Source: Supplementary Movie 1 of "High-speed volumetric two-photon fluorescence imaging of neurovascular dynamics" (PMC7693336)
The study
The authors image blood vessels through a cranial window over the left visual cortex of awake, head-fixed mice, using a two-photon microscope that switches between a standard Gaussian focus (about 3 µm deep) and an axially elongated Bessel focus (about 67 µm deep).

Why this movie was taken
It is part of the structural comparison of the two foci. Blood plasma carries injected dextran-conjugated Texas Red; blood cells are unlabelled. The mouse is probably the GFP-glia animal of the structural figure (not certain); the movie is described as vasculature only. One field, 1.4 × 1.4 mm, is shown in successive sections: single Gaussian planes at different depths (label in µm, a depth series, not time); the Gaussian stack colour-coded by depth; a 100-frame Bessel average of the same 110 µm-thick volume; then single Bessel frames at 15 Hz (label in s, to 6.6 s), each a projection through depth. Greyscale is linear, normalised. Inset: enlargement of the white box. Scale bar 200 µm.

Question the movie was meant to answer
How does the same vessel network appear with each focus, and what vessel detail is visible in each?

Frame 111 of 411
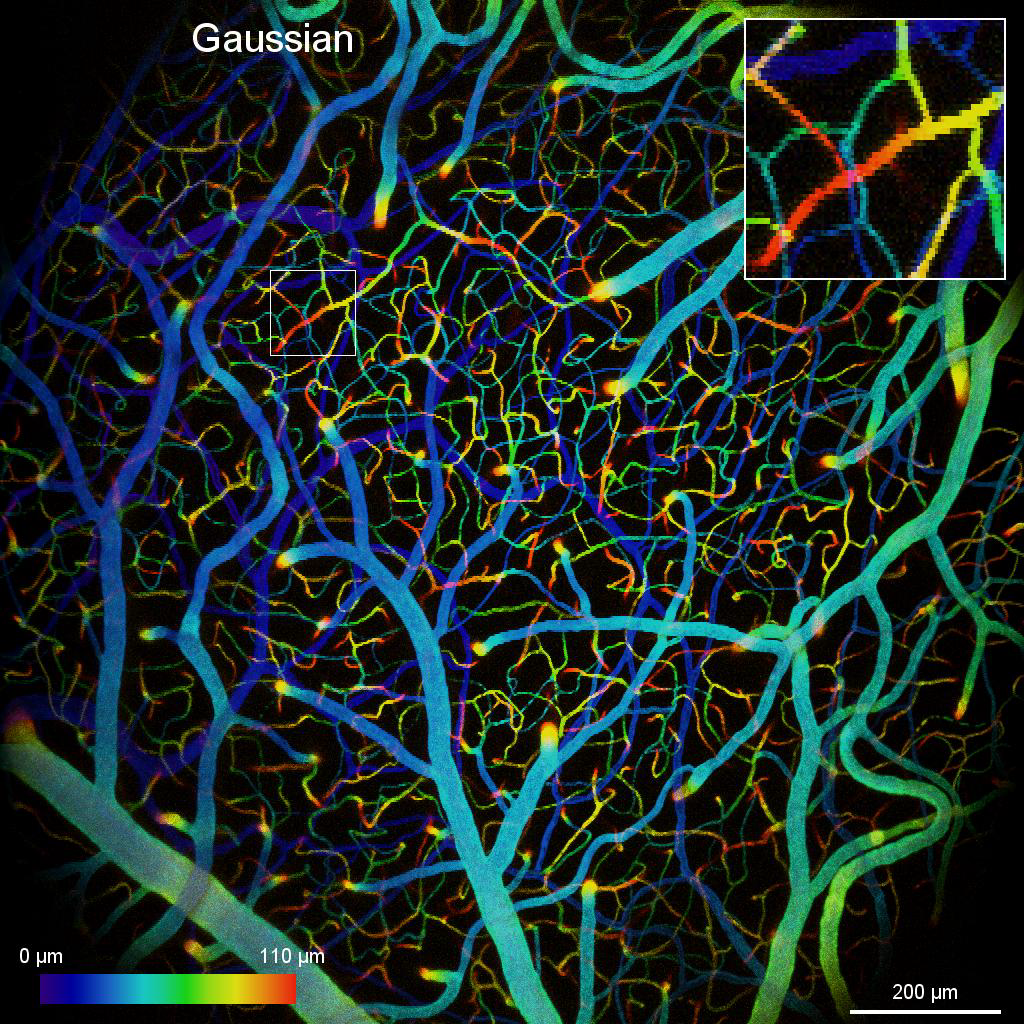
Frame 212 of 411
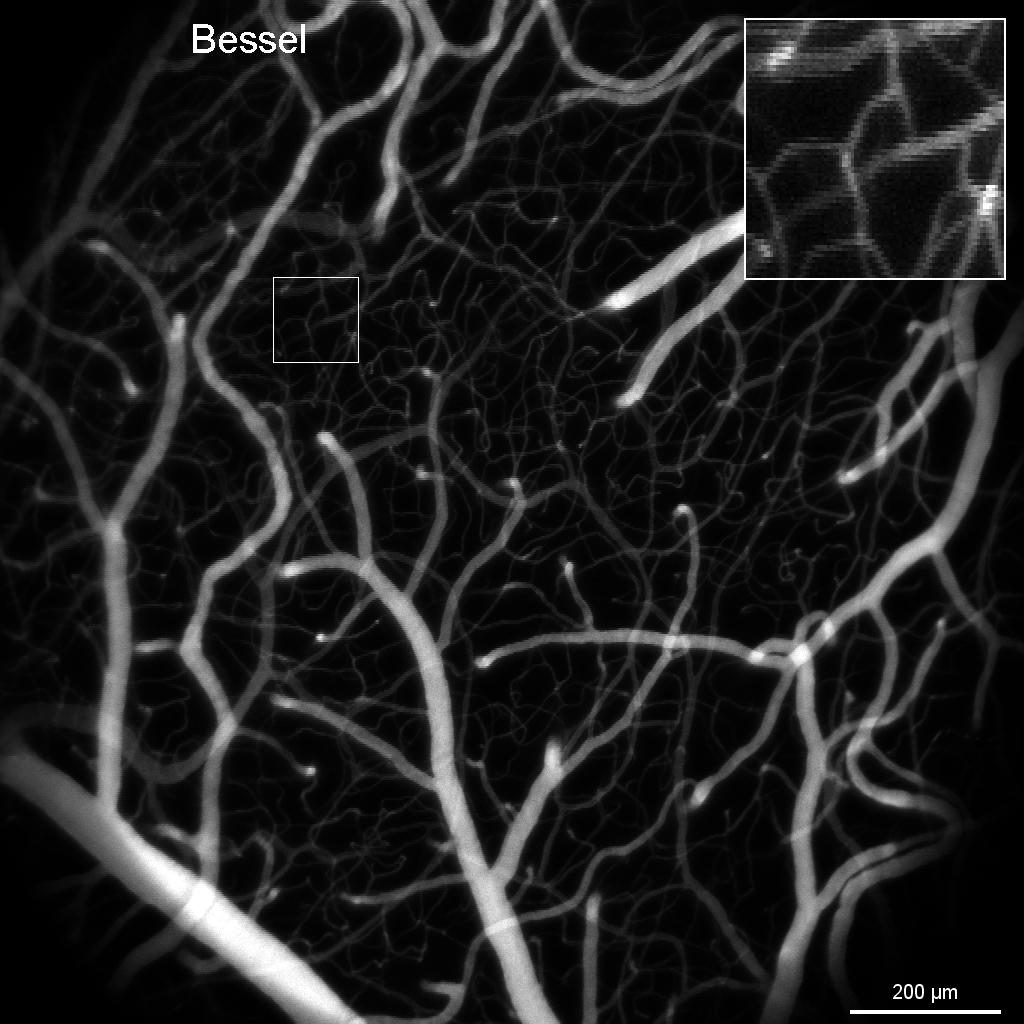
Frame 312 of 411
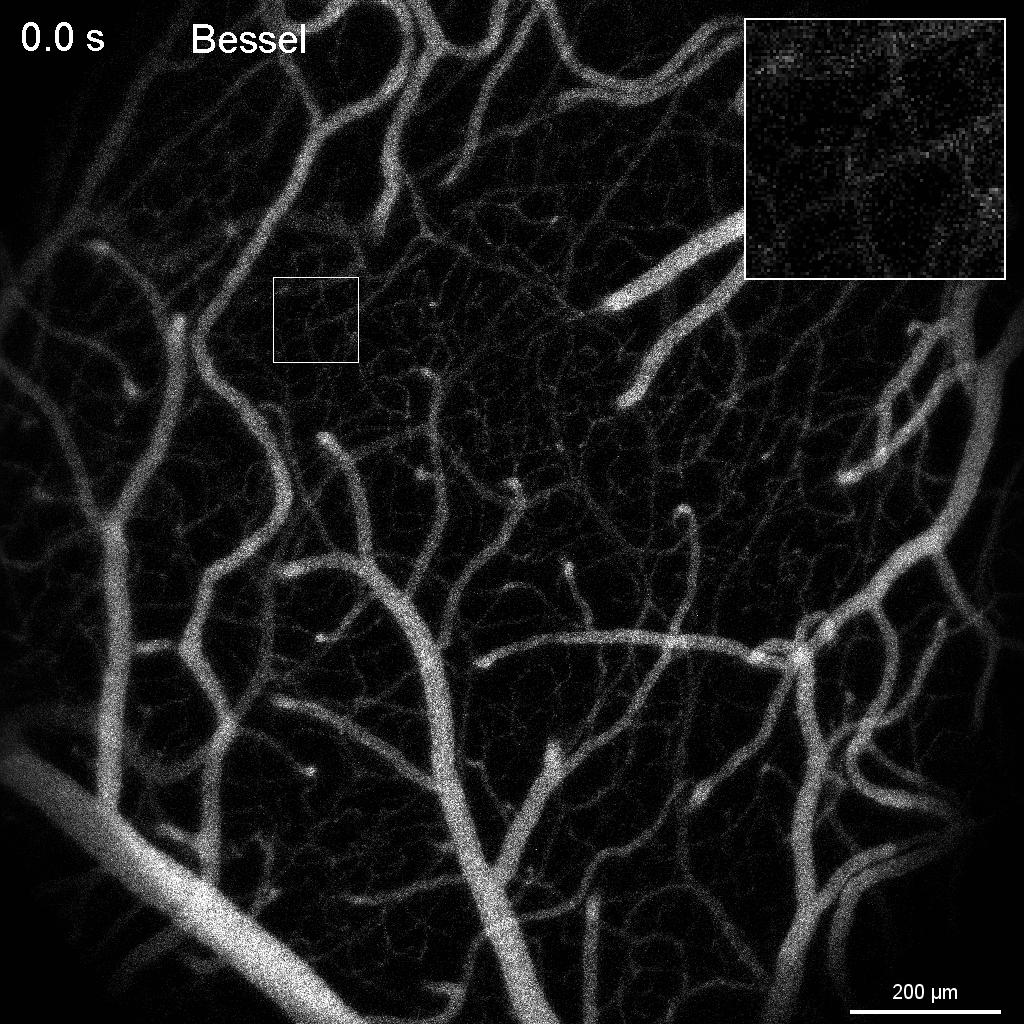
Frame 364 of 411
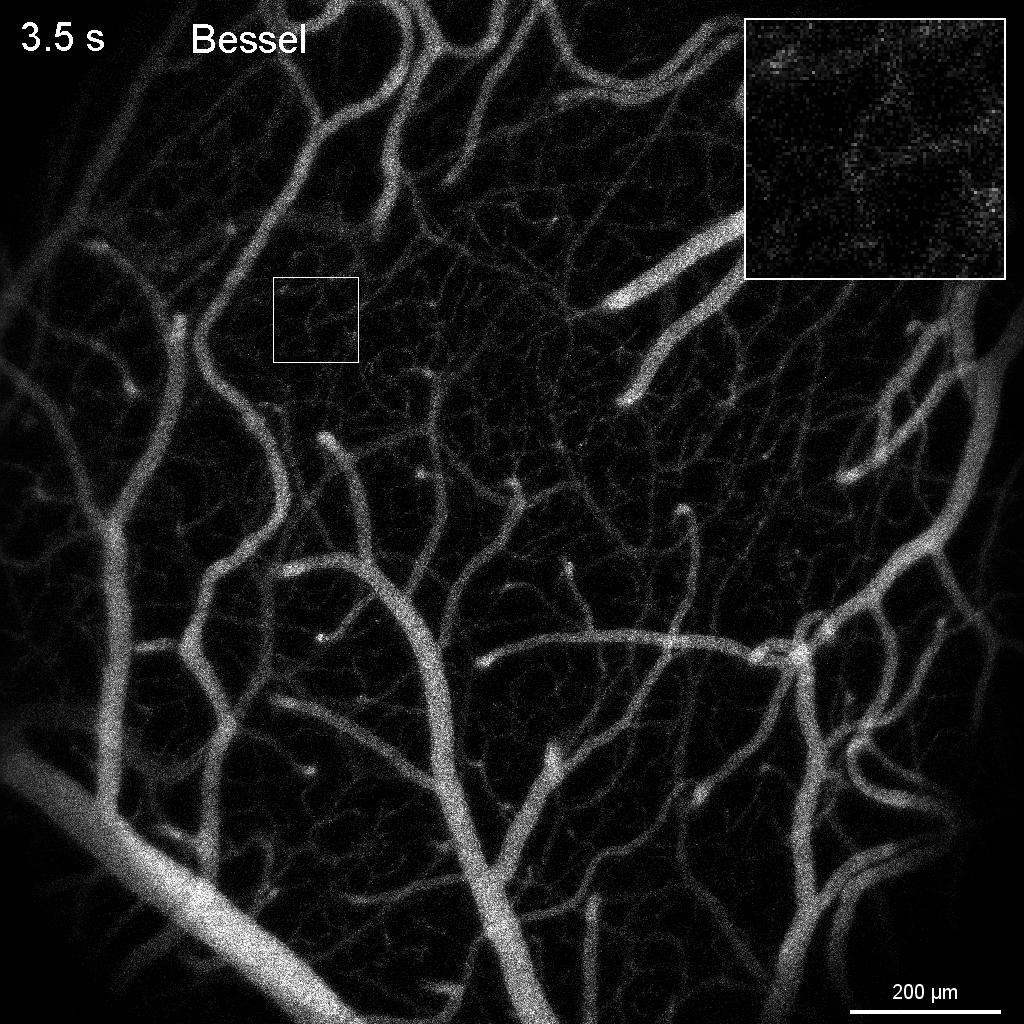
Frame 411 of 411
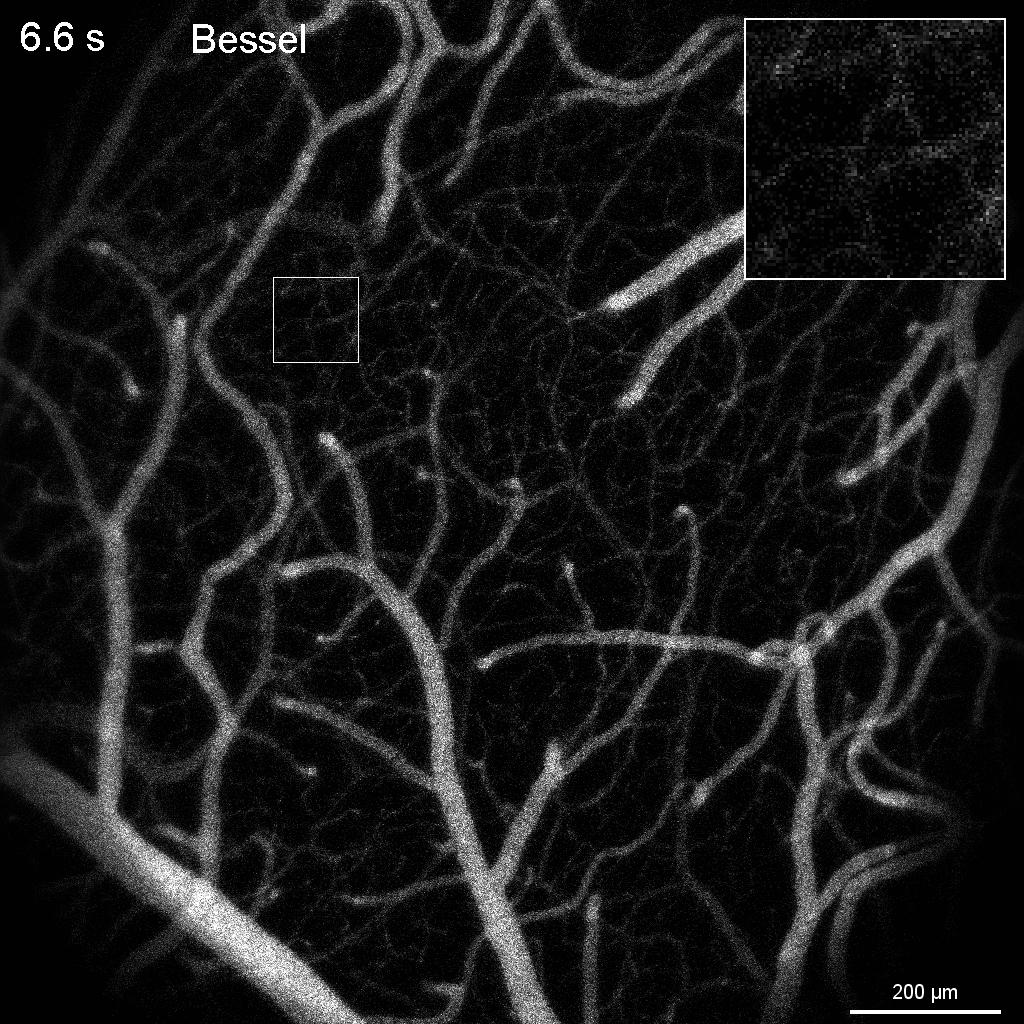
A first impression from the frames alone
Separate pial paths narrow together at rest while neighbouring trees hold their calibre. The notes report that these three paths narrow by about 4–5% over 3–5 s, while the V tree, the paired branches and the straight tributary of the widest trunk stay within about 1%. The narrowing vessels include ones that cross over their neighbours. Synchrony across much of a 1.4 mm field with no stimulus suggests a shared drive, such as arousal or autonomic tone, acting on smooth muscle; the drive is inferred. Calibre dynamics could thus sort arteries from veins without a marker. The change is near or below one displayed pixel, comes from averaging along segments, and covers only part of one cycle.

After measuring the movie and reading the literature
Some resting surface vessels narrow together, others do not
During 6.6 seconds in an awake, unstimulated mouse, two sets of surface vessels that look like arteries narrow together by a few per cent while their likely-vein neighbours barely change, which fits ordinary spontaneous vasomotion that the same paper plots in another field.

What could not be tested comes first: this movie has no artery marker, no pupil or movement record, and only part of one cycle. Vessel class and any common drive are therefore inferred.

What is seen is solid. Calibre was fitted along 52 automatically traced segments, 48 passing a noise cut. The upper S trunk narrows by 4.3%, the upper right trunk by 3.3% and its straight branch by 3.8%; V tree, left tributary and widest trunk change by 0.5% or less, the paired branches by 0.9%. Of 16 segments on the two arterial-looking trees, 15 narrow by more than 1% in both even and odd frames; of 19 on other vessels, none does. Two corrections: narrowing fades along the lower S trunk, and the lower right vessel is separate and steady.

Dimming of 3–4% affects every vessel, but simulated dimming leaves width unchanged and injected narrowing is recovered. Lateral drift is too small. Simulated focus shifts fail to reproduce the map, though that control is incomplete.

Some results cut the other way. Changes form a continuum rather than two separate groups. Class-free clustering captures 10 of 16 arterial-looking segments and none of 19 others, but also 5 of 17 unassigned ones, and a small vessel that looks continuous with the V tree narrows by 2.0±0.8%. So sorting by calibre alone works for most larger vessels here, not all. The two sides agree at r=0.94 over 5.6 s, 0.77 detrended, and just 0.31 for bin-to-bin differences: slow co-narrowing is seen, a shared drive is not shown.

Vasomotion of arterioles beside passive veins is the best reading. Two of three other movies show mobile and steady vessel sets. Movie 3 qualifies it: large trunks there change by 3–5% and partly follow the pupil. Movie 4 shows one vessel and its branch moving together and cannot test separate paths.

The source paper uses this field structurally but reports the phenomenon in another: oscillating diameters, field-wide arteriolar co-variation and a marker-free arteriole–venule split, plus pupil entrainment. A referee read the videos likewise. Independent work reports fluctuating arterioles and steady venules.

Verdict: a real, carefully spotted effect; partly supported interpretation; already in the source paper in kind. What remains new is one more short instance.

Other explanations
1) Brightness or display change altering apparent width (2%): all vessels dim, only some narrow; simulated dimming has no effect in 11 of 11. 2) Focus drift or axial motion (5%): simulated shifts are too small and wrongly patterned, but the simulation failed for many segments, three strong narrowers among them. 3) Lateral motion (2%): too small and too late. 4) Noise or blood-cell gaps (3%): even and odd frames agree, r=0.79. 5) As an account of the synchrony only: two independently oscillating or drifting arterial trees caught in step for one part-cycle (about 30%), not excluded; conduction through connections outside the field (about 15%), not excluded. 6) Lingering effect of brief isoflurane used for dye injection: cannot be excluded as a modifier of tone.

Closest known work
Nearest: the source, PMC7693336 (opened): same method, phenomenon, marker-free sorting and pupil link; differs only in field and in leaning on brightness maps. What is left as new: only that this structural clip contains another instance. PMC12096159 (opened, passages): pial arterioles fluctuate spontaneously in unanaesthetised mice 'while venules do not notably change'; selected vessels, not a whole field. PMC11023696 (opened, passages): spontaneous vasomotion in awake mice and brain-wide synchrony under visual entrainment; wide-field, stimulus-locked. PMC7758068 (opened, passages): arteriole diameter follows whisking and arousal state; no venous comparison in passages read. PMC4181491 (not opened, listing only): most dural vessels constrict during locomotion.

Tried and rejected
Brightness dip, lateral motion, focus shift (incompletely), dependence on vessel width, depth or brightness (r=0.14, 0.02, -0.02), and repeated frames (consecutive frames all differ). First Movie 2 pass used a noise filter that discarded the most active vessels; redone without it. Edge-by-edge symmetry was uninformative, because small sideways shifts dominate each edge. A gap between vessel classes was looked for and not found. T1 brightening and S2 dimming near the end were not explained.

